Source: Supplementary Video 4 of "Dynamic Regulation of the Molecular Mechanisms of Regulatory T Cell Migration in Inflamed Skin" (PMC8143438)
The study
The authors use multiphoton intravital microscopy of flank skin in anaesthetised Foxp3-GFP mice to test which molecules affect Treg movement in the dermis, in resting skin and during oxazolone-induced contact sensitivity (CS).

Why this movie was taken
It tests blockade of the alpha v integrin. Mice received intradermal isotype control antibody (left panel, "Isotype") or anti-alpha v antibody (right panel, "Anti-alpha v") 2 h before imaging. Sequences are from 24 h and 48 h after CS challenge; a title card opens the file, and the last frame does not print which time point it shows. Tregs are green (GFP), dermal collagen is blue (second harmonic signal), hair follicles are yellow. Coloured lines are Treg migration paths; the meaning of the line colours is not stated. Image stacks (2 µm steps, 100-150 µm deep) were taken every 60 s, about 30 min per sequence. No clock is visible in the frames supplied. Scale bar 40 µm.

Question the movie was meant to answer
Does blocking the alpha v integrin affect Treg movement in the dermis, and how do the two panels compare at each time point?

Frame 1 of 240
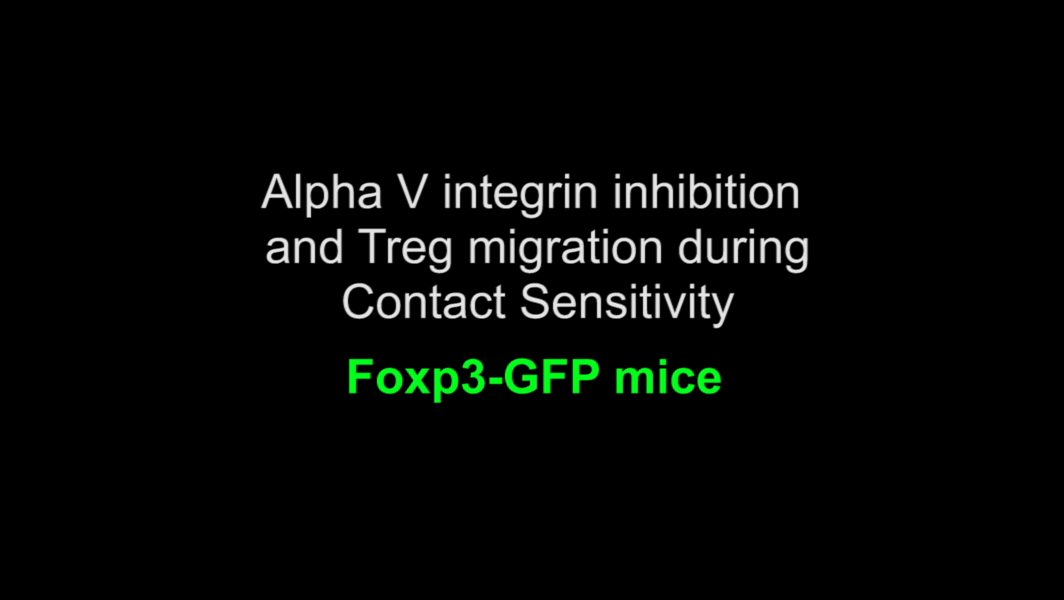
The system is the dermis of a living mouse during contact sensitivity, where regulatory T cells patrol a collagen-rich matrix around hair follicles. Oxazolone modifies skin proteins, and on challenge of a sensitised animal, memory and effector T cells recognise these and drive inflammation, which Tregs restrain. Foxp3 is the Treg lineage transcription factor, so GFP identifies these cells, while the second harmonic signal shows the fibrillar collagen they move through.

T cells crawl by actin-driven protrusion and rear contraction. In loose or confined spaces they can manage with little adhesion, but in other work, effector CD4 T cells in inflamed dermis relied on alpha v integrins, which bind RGD-containing matrix proteins such as fibronectin. Inflammation increases such matrix, so Tregs may use the same grip. The antibody tests this: if they do, blocked cells should make shorter, slower paths than isotype controls, perhaps differently at 24 h and 48 h. Alpha v integrins also activate latent TGF-beta, but a 2 h block probably reports mostly on adhesion.

The state of the tissue cannot be judged yet: this frame is only a title card naming the integrin, the contact sensitivity setting and the Foxp3-GFP mice, with no cells or baseline motility visible.

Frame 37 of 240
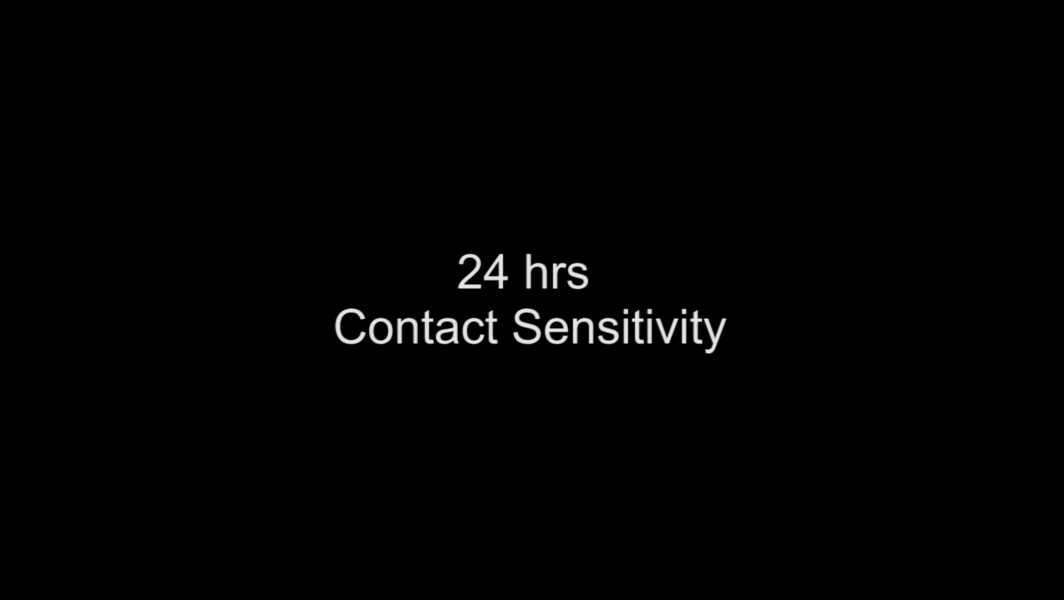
The next tissue to be shown is dermis 24 h after challenge, when the recall response is well under way. No Tregs, collagen or follicles are visible yet, only a card naming the time point, so there is still no evidence on migration.

In earlier work on Foxp3-GFP mice, most Tregs in resting dermis barely moved. Contact sensitivity recruited more Tregs and set a larger share moving, partly through the chemokine receptor CCR4 and dependent on effector T cell recruitment. If that holds here, isotype-treated skin should contain a mixture of crawling and stationary Tregs, leaving room for a block to reduce movement.

Because antibody is injected 2 h before imaging, inflammation will have developed for about 22 h with alpha v available. The 24 h comparison therefore mainly tests whether Tregs already in the tissue need alpha v to keep moving, rather than whether they need it to enter the skin.

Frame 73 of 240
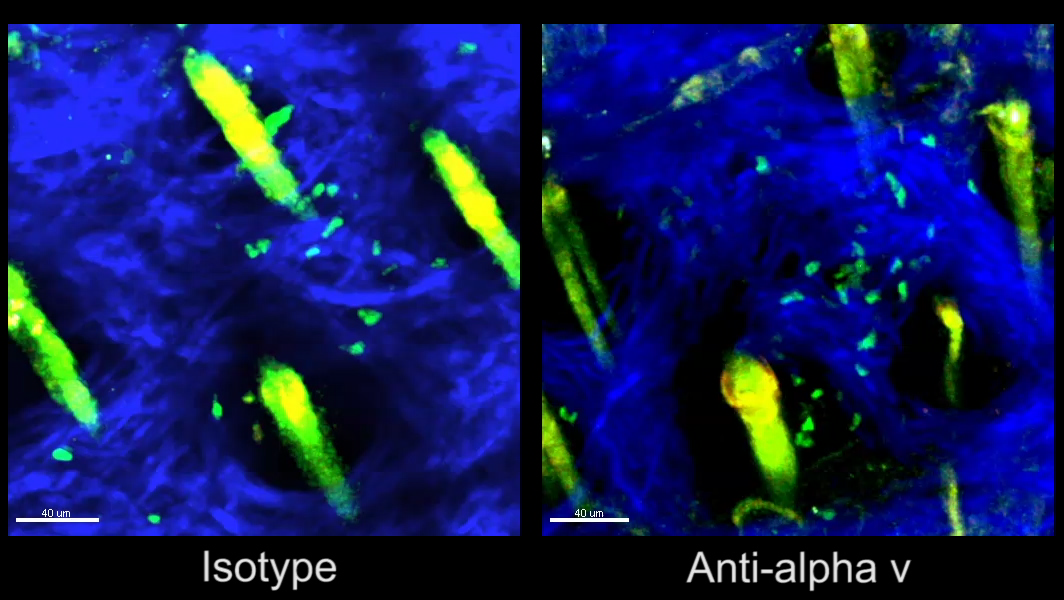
At 24 h after challenge, Tregs occupy the dermis in both treatments, concentrated in the collagen between hair follicles and close to the follicles rather than spread evenly. In other work, skin Tregs associate with follicles, which supply chemokines and niche signals, so local attraction or retention probably contributes to this clustering. The dark gaps around several follicles lack second harmonic signal, as expected where cells and glands replace fibrillar collagen. Some Tregs lie in or beside these gaps, so they may meet quite different substrates within tens of micrometres.

Both groups contain rounded and elongated Tregs. Elongation fits crawling or squeezing between fibres, but shape alone does not show movement. The anti-alpha v field holds more Tregs, which probably reflects patchy distribution between sites, since a 2 h block is unlikely to have built up such a cluster. No migration paths are drawn and there is no earlier tissue view, so the effect on motility remains open.

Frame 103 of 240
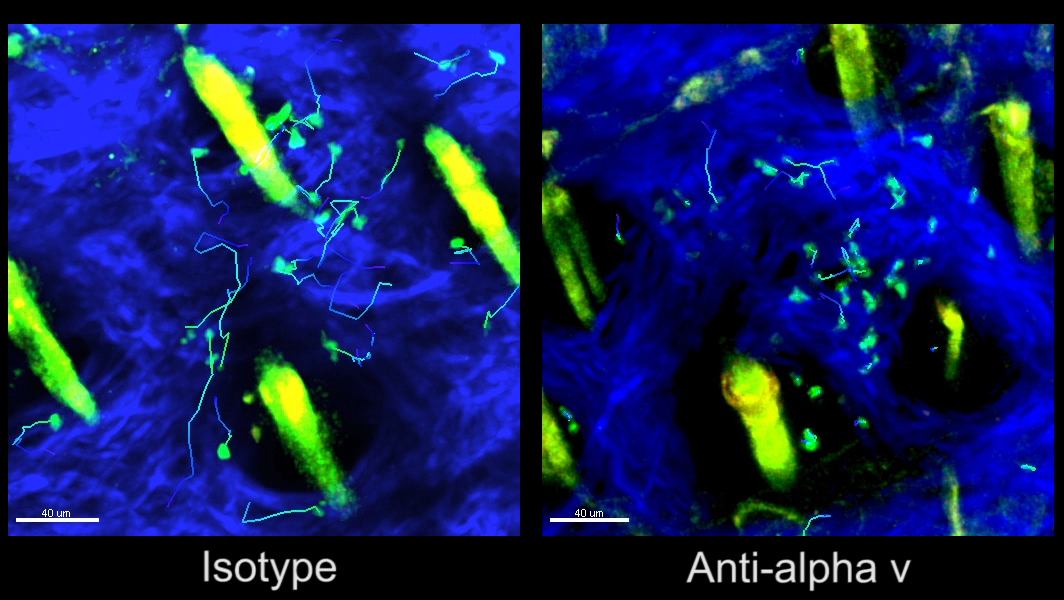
At 24 h after challenge, isotype-treated Tregs actively crawl through the dermis, whereas most Tregs under alpha v blockade stay close to where they started. In the isotype field, cells travel tens of micrometres, some well over 40 µm, with sharp turns and reversals. That suggests local searching rather than migration toward one source. Several loop near a follicle's end while others cross the collagen between follicles, so any follicle attraction is not firm anchoring.

In the blocked field, the dense interfollicular group largely persists with short paths, and Tregs beside the central follicle also barely move. This fits Tregs needing alpha v to grip RGD-bearing matrix and turn actin flow into displacement. A few cells still cover roughly 30-40 µm, perhaps through incomplete block, other integrins or low-adhesion squeezing. Each treatment is one field, so local retention signals or crowding could contribute. The comparison supports a role for alpha v at 24 h but does not prove it.

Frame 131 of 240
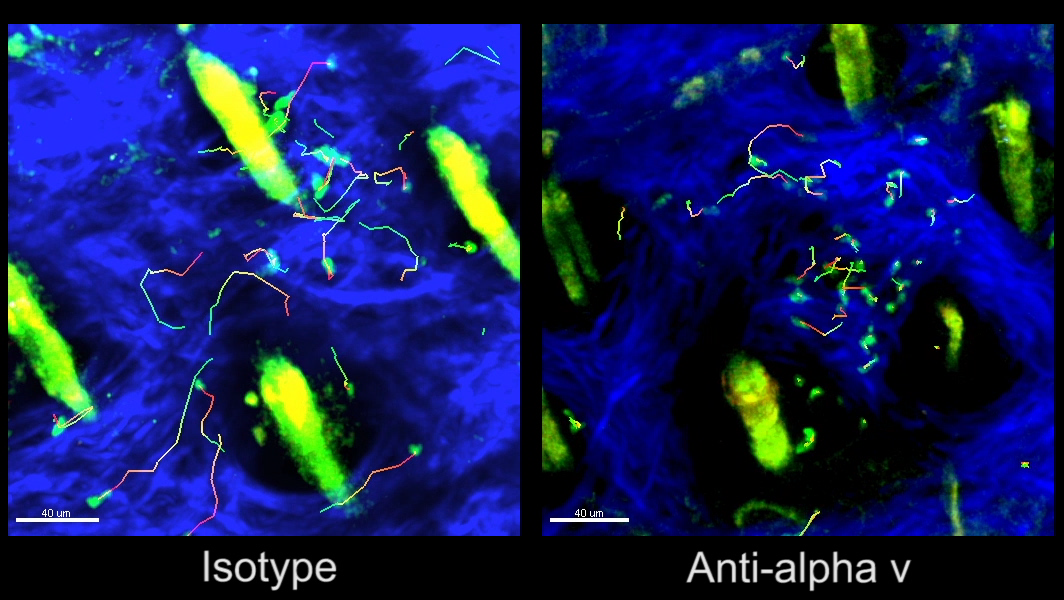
Isotype-treated Tregs keep searching the dermis, alternating runs, turns and pauses. One travels roughly 100 µm past the lower follicle into the collagen in about 14 min, near 7 µm/min, while another goes the opposite way through the same stretch. A third, having reached that follicle's tip, continues beyond it, and a fourth swings around and doubles back. Opposite traffic in one corridor argues against a single attracting source. Others hardly advance: one beside the right-hand follicle stays local, and one near the lower follicle moves, then stalls. This mixture suggests local contacts or signals slow individual cells without stopping the population.

Under alpha v blockade, the dense interfollicular group and the cells beside the central follicle still make little net progress. Over the 24 h sequence, blocked Tregs typically shift only 1-2 µm in 5 min, against 6-11 µm for isotype cells. Short, crooked paths suggest they still protrude and change direction but gain poor traction. Blockade is not complete arrest, however: cells in the upper collagen follow curved paths beyond 40 µm. They may use other integrins or squeeze along fibres. Older path segments disappear after about 14 min in both fields, so the lines show recent travel and can be compared fairly. The 24 h difference persists, but it varies by location and cell.

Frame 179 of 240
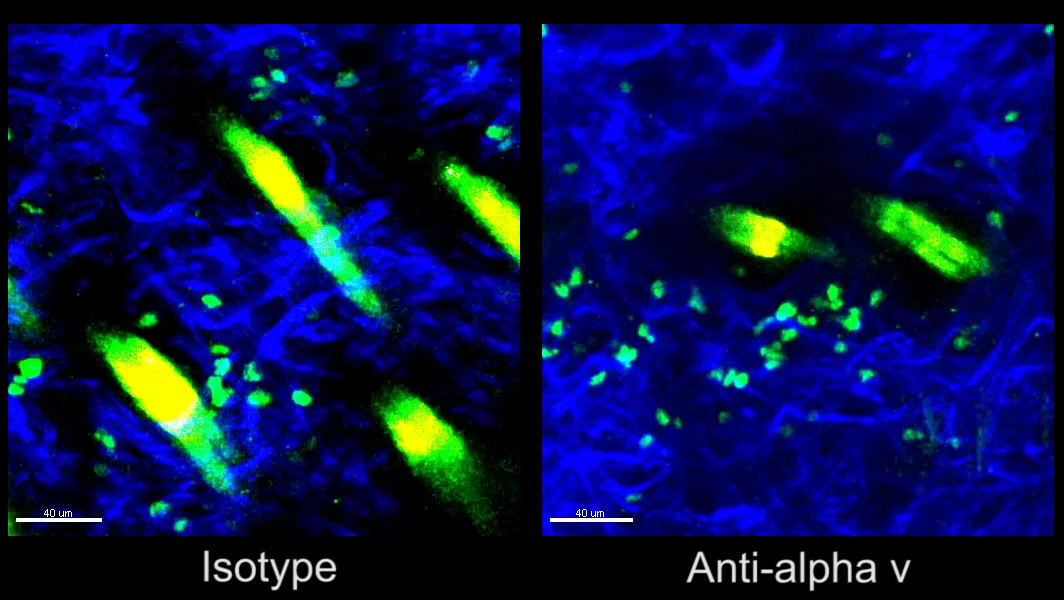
By 48 h after challenge, Tregs remain in the inflamed dermis and still gather unevenly around follicles. Isotype-treated cells cluster beside the lower follicle, with smaller groups elsewhere, while Tregs under alpha v blockade form a dense band in the collagen just below two follicles. This is different tissue from the 24 h fields, so these are not the same cells followed over time.

Most Tregs in both fields look compact, with some elongated cells among them, but this is no clear change from 24 h. Isotype cells are about as elongated as before, and although blocked cells start out somewhat rounder, too few stand alone to be sure, because touching neighbours hide their outlines. A compact cell may be unpolarised, paused at a contact with an antigen-presenting cell, or simply between steps, so shape does not yet say which cells will crawl. The collagen looks looser, which would fit oedema, but imaging depth could also cause this.

With no paths drawn yet, motility is unknown. If the isotype cells prove sluggish, blockade will have little movement left to remove; if they crawl widely, alpha v dependence can be tested again.

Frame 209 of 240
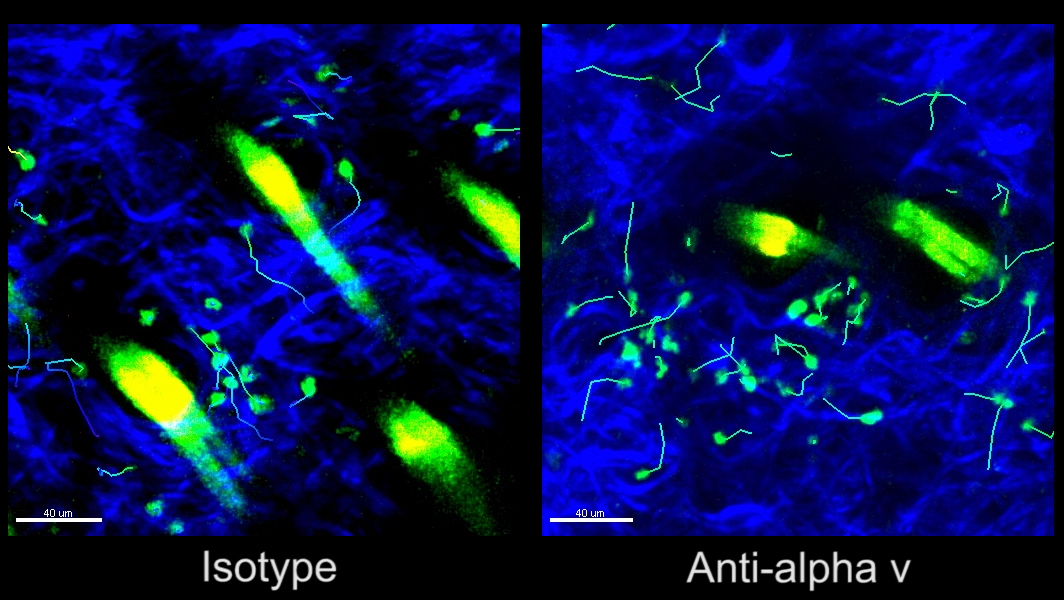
By 48 h after challenge, Tregs crawl through the dermis under alpha v blockade, so the clear restraint seen at 24 h is not evident here. Blocked cells make paths of roughly 20-45 µm across much of the collagen. Because each drawn path in this field covers only the last 5 min or so, the quicker cells are making about 6-9 µm/min. Members of the dense band move too: some in its core, just below the follicles, only shuffle, but others turn within it, and a few have crawled out into the collagen below.

Isotype-treated Tregs are mixed and mostly slower. One travels about 50 µm in some 10 min through the collagen alongside the central follicle, keeping roughly 25 µm from its shaft rather than heading to it. Two rounded cells near the lower follicle stay in place, and several neighbours remain clustered, though one starts to emerge from the cluster's edge. Compact cells in the blocked field crawl while compact isotype cells sit still, so shape is a poor guide to motility.

Tregs may now rely on other integrins, such as beta 1 integrins paired with other alpha chains, or squeeze with little adhesion through a loosened matrix. Incomplete block or differences between sites could also explain this, since only one field per treatment is shown.

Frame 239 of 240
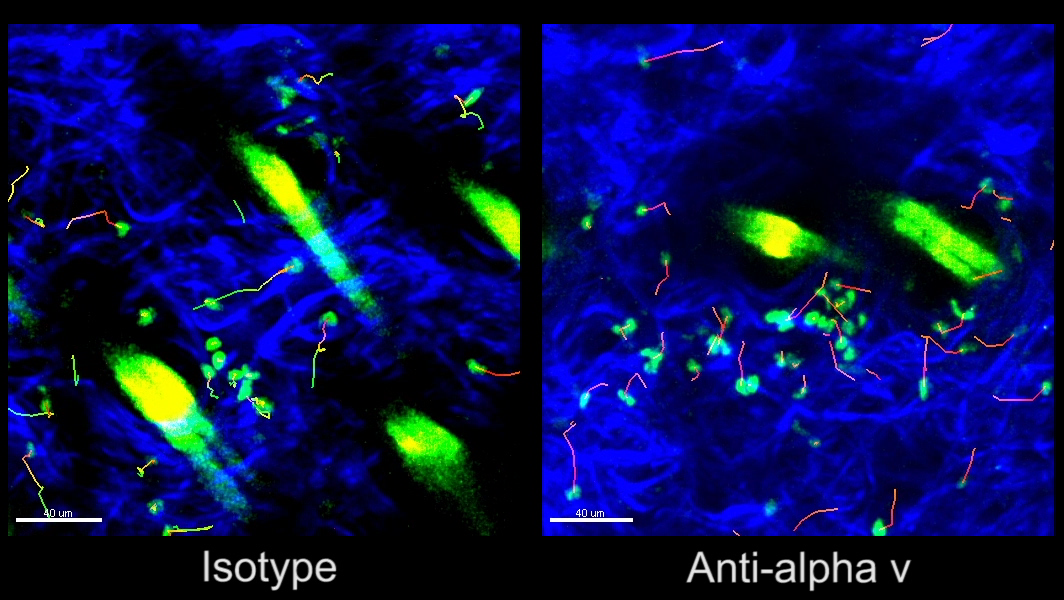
At 48 h after challenge, Tregs under alpha v blockade keep crawling, so integrin dependence appears weaker than at 24 h. Cells in and around the dense band repeatedly make new runs of about 15-45 µm. Yet the band persists, so local cues probably hold the group together while its members move.

Isotype-treated Tregs remain mixed. The traveller beside the central follicle runs on towards the follicle's other end and then disappears, probably in depth. One cell apparently leaves the cluster beside the lower follicle, passes a stationary neighbour and covers some 60-70 µm before stalling near the central follicle's shaft. Another, from beyond the cluster's edge, advances about 40 µm in 15 min. Most of the cluster only shuffles, as expected if contacts or local signals hold these cells.

Old path segments last about 14 min in the isotype panel but only about 5 min in the blocked one, so drawn lengths understate blocked movement. Followed cell by cell, blocked Tregs typically shift 7-9 µm in 5 min and isotype cells about 3 µm, so in these fields the blocked cells are the more mobile. That need not mean blockade speeds Tregs up: the isotype field may simply be a place where cells dwell. Other integrins or low-adhesion crawling could compensate for alpha v, but waning block or site differences remain possible with one field per treatment.

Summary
Regulatory T cells patrol inflamed dermis by crawling through collagen around hair follicles, stopping and turning as local cues and contacts dictate. The movie compares this patrol with and without alpha v integrin, which in other work gives effector CD4 T cells a grip on RGD-bearing matrix such as fibronectin (PMC7393769).

At 24 h after challenge (frames 73-131), isotype-treated Tregs made long, turning runs, some reaching about 100 µm in 14 min, while others stalled. Under alpha v blockade, most Tregs between and beside follicles stayed local, with short, crooked paths, although a few in the upper collagen travelled beyond 40 µm. Typical displacement in 5 min was 6-11 µm for isotype cells and 1-2 µm for blocked cells.

At 48 h, announced by its own card (frames 179-239), isotype-treated cells were mixed, with a largely local cluster beside one follicle and a few runs of 40-70 µm. Blocked cells covered 15-45 µm within about 5 min, around and within a persistent band below two follicles. Typical 5 min displacement was about 3 µm for isotype cells and 7-9 µm for blocked cells. Alpha v therefore seemed to matter more at 24 h, perhaps because Treg adhesion or the matrix had changed.

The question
Partly answered. At 24 h, alpha v blockade appears to restrict Tregs: frame 131 shows long isotype paths beside mostly short blocked ones, drawn over the same period, consistent with frame 103. At 48 h there is no restraint: in frames 209 and 239 the blocked cells are more mobile than the isotype cells, even though their paths are erased sooner. Much of this reversal comes from the isotype cells, many of which stay local.

The study's companion RGD peptide movie shows the same pattern: RGD-treated Tregs move less than controls at 24 h but at least as much at 48 h. This supports a passing need for RGD-binding integrins. Against it, control fields differ widely: Tregs in the 24 h vehicle field of the PI3K inhibitor movie moved about as little as the alpha v-blocked cells here. With one field per treatment and different tissue at each time, this movie cannot establish the size of the effect, show that 48 h movement is independent of alpha v, or show that blockade speeds cells up.

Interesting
First, at 24 h the blocked cells that travelled furthest were in the upper collagen, while those beside the central follicle and in the dense group barely moved. Alpha v dependence may vary with substrate or crowding. Confidence is low to moderate. Test by staining fibronectin after imaging and relating it to track speed, with and without beta 1 blockade.

Second, at 48 h the blocked Tregs' band below the follicles persisted while its members moved and some crawled out. Follicle chemokines or antigen-presenting cells could retain the group without anchoring individuals. I am fairly sure of the persistence, but not of the cause. Test by imaging Tregs with CD11c-reporter cells and blocking CCR4 or MHC class II.

Third, at 48 h blocked Tregs were two to three times as mobile as isotype cells, with no clear difference in shape from 24 h. Losing an adhesion that holds cells back could free them, or the isotype field could be a dwelling site. I am fairly sure of the difference between these two fields, but confidence in a drug effect is low. Test with many fields per mouse, imaging the same site before and after antibody, plus beta 1 blockade or ROCK inhibition to tell other integrins from low-adhesion crawling.

